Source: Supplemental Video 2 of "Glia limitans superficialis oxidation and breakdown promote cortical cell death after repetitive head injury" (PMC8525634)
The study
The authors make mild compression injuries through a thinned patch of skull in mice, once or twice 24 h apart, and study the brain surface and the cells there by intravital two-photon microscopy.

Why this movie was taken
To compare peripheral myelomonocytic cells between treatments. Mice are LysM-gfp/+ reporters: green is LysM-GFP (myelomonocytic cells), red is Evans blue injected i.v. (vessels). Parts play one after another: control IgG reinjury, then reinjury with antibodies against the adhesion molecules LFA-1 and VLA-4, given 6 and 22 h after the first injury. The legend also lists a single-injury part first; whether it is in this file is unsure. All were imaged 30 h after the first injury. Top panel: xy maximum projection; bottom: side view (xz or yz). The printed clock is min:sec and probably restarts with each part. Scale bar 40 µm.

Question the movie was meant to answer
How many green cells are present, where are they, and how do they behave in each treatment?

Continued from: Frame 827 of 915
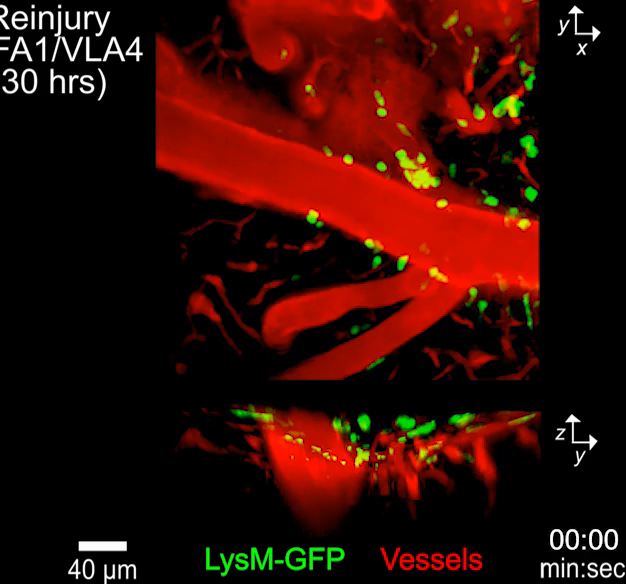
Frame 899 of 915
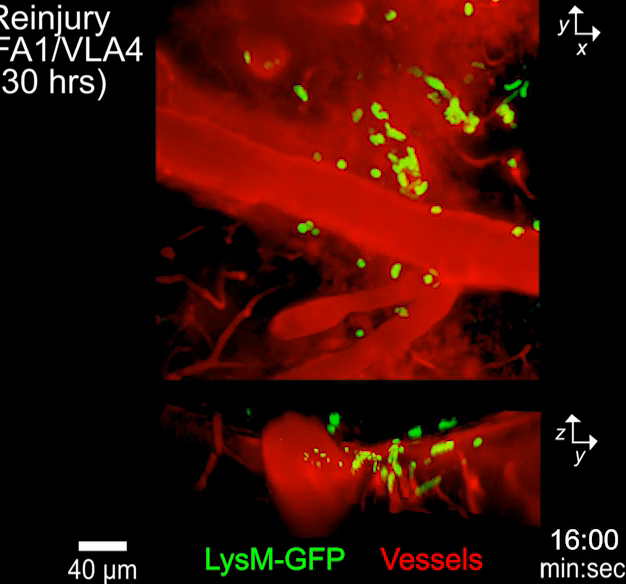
The residual myelomonocytic cells replay the LFA-1/VLA-4 blockade from 00:00 to 16:00, so no new time point is added, but the vessel branch point emerges as a site of both holding and turnover. It carries at least two cells at first and one from 06:40 to 10:40. A second cell then appears beside the held one at 12:00 and moves step by step to lie about 35 µm away, between the branches, by 16:00, while its neighbour stays put. This is the crawling cell described earlier. It may have arrived in the blood or slid out from behind its neighbour. Flow is often slower or disturbed where vessels branch, which might help cells touch down here despite weakened adhesion, but flow is not shown.

The small vessel-edge group holds a further lesson. Two cells that kept their places for over 13 minutes leave between 13:20 and 14:40, and the cell left at 16:00 is a newcomer that appeared at 12:00. The newcomer is GFP-dominant and slightly off the dye edge, whereas those lost lay closer to it, so it may be lodged in tissue rather than attached to endothelium. No wall crossing is seen.

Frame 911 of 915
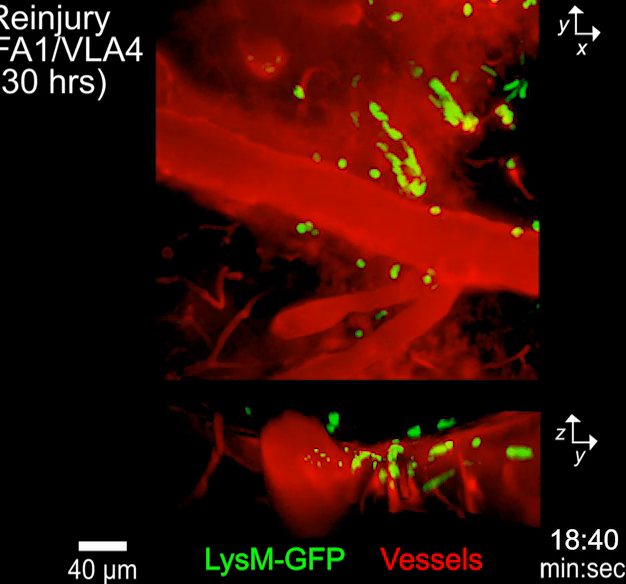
The residual myelomonocytic cells replay their final 160 seconds under LFA-1/VLA-4 blockade, so their low number and mixed behaviour stand. The travelling cell near the branch point deserves a closer look: along its roughly 17 µm path it slows, becomes more slender and is less overlapped by Evans blue, while its neighbour stays put. It also dims, but so does that neighbour, so dimming says little. It could be leaving a vessel or crawling through tissue from beneath the branch into the gap beside it. It is the best candidate for exit here, but no wall crossing is resolved.

The two files beside the large vessel lie about 15 µm apart. The dye between them is no brighter than the haze on either side, so they do not clearly flank a filled lumen; the side view places a GFP column at the same position above penetrating dye streaks. They could follow a small vessel's outer wall, a perivascular space or another tissue track. Cells also appear at the field's far margin, probably entering. Blockade is associated with a much smaller infiltrate, but some contact and motility persist.

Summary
The injured brain surface recruits LysM-GFP myelomonocytic cells, mainly neutrophils and monocytes, from blood. In other tissues, LFA-1 and VLA-4 let such cells arrest on activated endothelium, crawl and exit. After a single injury, scattered cells line vessels and lie in dye-poor tissue, and build up from about 8 to 24% of the field over 18:40. With control IgG, reinjury gives hundreds of cells packed into bands beside large Evans blue-filled, probably vascular, channels, covering about 56% of the field at 00:00 and 44% at 18:40. The band cores persist, but their edges loosen: the lower junction stays crowded through 05:20, then clears steadily to 18:40. Detachment, crawling, changing flow and a slow rise of the tissue through the imaged depth remain possible causes.

With both integrins blocked, several dozen cells remain, about 3% of the field. Some keep their sites along the large vessel for nearly 19 minutes, two others leave its edge abruptly after more than 13, a cluster beside it extends into files of elongated cells, and one cell crawls from the branch point from 12:00 and slows by 18:40. The infiltrate never approaches the IgG bands. All three recordings replay, so the abrupt change at each restart is not recruitment or loss.

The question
The movie answers partly. Single injury shows roughly 130 to 270 resolvable cells, many of them GFP-only over dye-poor tissue, increasing with time (frames 37 to 121). IgG reinjury shows hundreds of cells, mostly superficial and in dense bands beside and overlapping dye-filled channels, with persistent cores and changing edges (frames 341 and 515). Blockade shows several dozen cells along the large vessel, in files beside it, and as GFP-only cells above the dye layer, mixing held, moving and briefly visible cells (frames 647, 809 and 911); this is fewer even than after single injury. The contrast in number is clear and fits integrin-dependent recruitment, but one field per treatment cannot establish its size or consistency. A vehicle-treated reinjury field in the paper's glutathione movie is similarly dense, at about 41 to 47% GFP cover, so the IgG field is not the only dense one. Side of the vessel wall and exit remain unresolved.

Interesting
First, at least six cells keep matching sites along the large vessel throughout blockade. Their persistence is fairly certain; its cause is not. They could use other adhesion molecules, have escaped blockade, or be lodged outside the wall; in cerebral malaria, the same antibody pair displaced luminal T cells but spared extravascular ones (PMC5131904). In muscle venules, Mac-1 supports crawling after LFA-1-mediated arrest (PMC3603207). An endothelial reporter, a test of antibody occupancy, and added Mac-1 blockade would help separate these.

Second, elongated cells form two files about 15 µm apart. I am fairly sure of the alignment, but the dye between them is no brighter than the surrounding haze, so whether they flank a small vessel, follow a perivascular space or use another track is open. Faster imaging with labelled endothelium and basement membrane could locate them.

Third, Evans blue haze lies beside the large vessel despite the sparse infiltrate, and focal dye swellings on small vessels spread into haze within the first 8 minutes. Some leakage may not need many myelomonocytic cells, because injury itself can damage vessels; after cortical impact, neutrophil depletion did not change Evans blue leakage (PMC3292978). Confidence is low, since haze was present at 00:00 and local tilt or depth change may explain its spread. Timed tracer injections with and without neutrophil depletion in this reinjury model would test it.

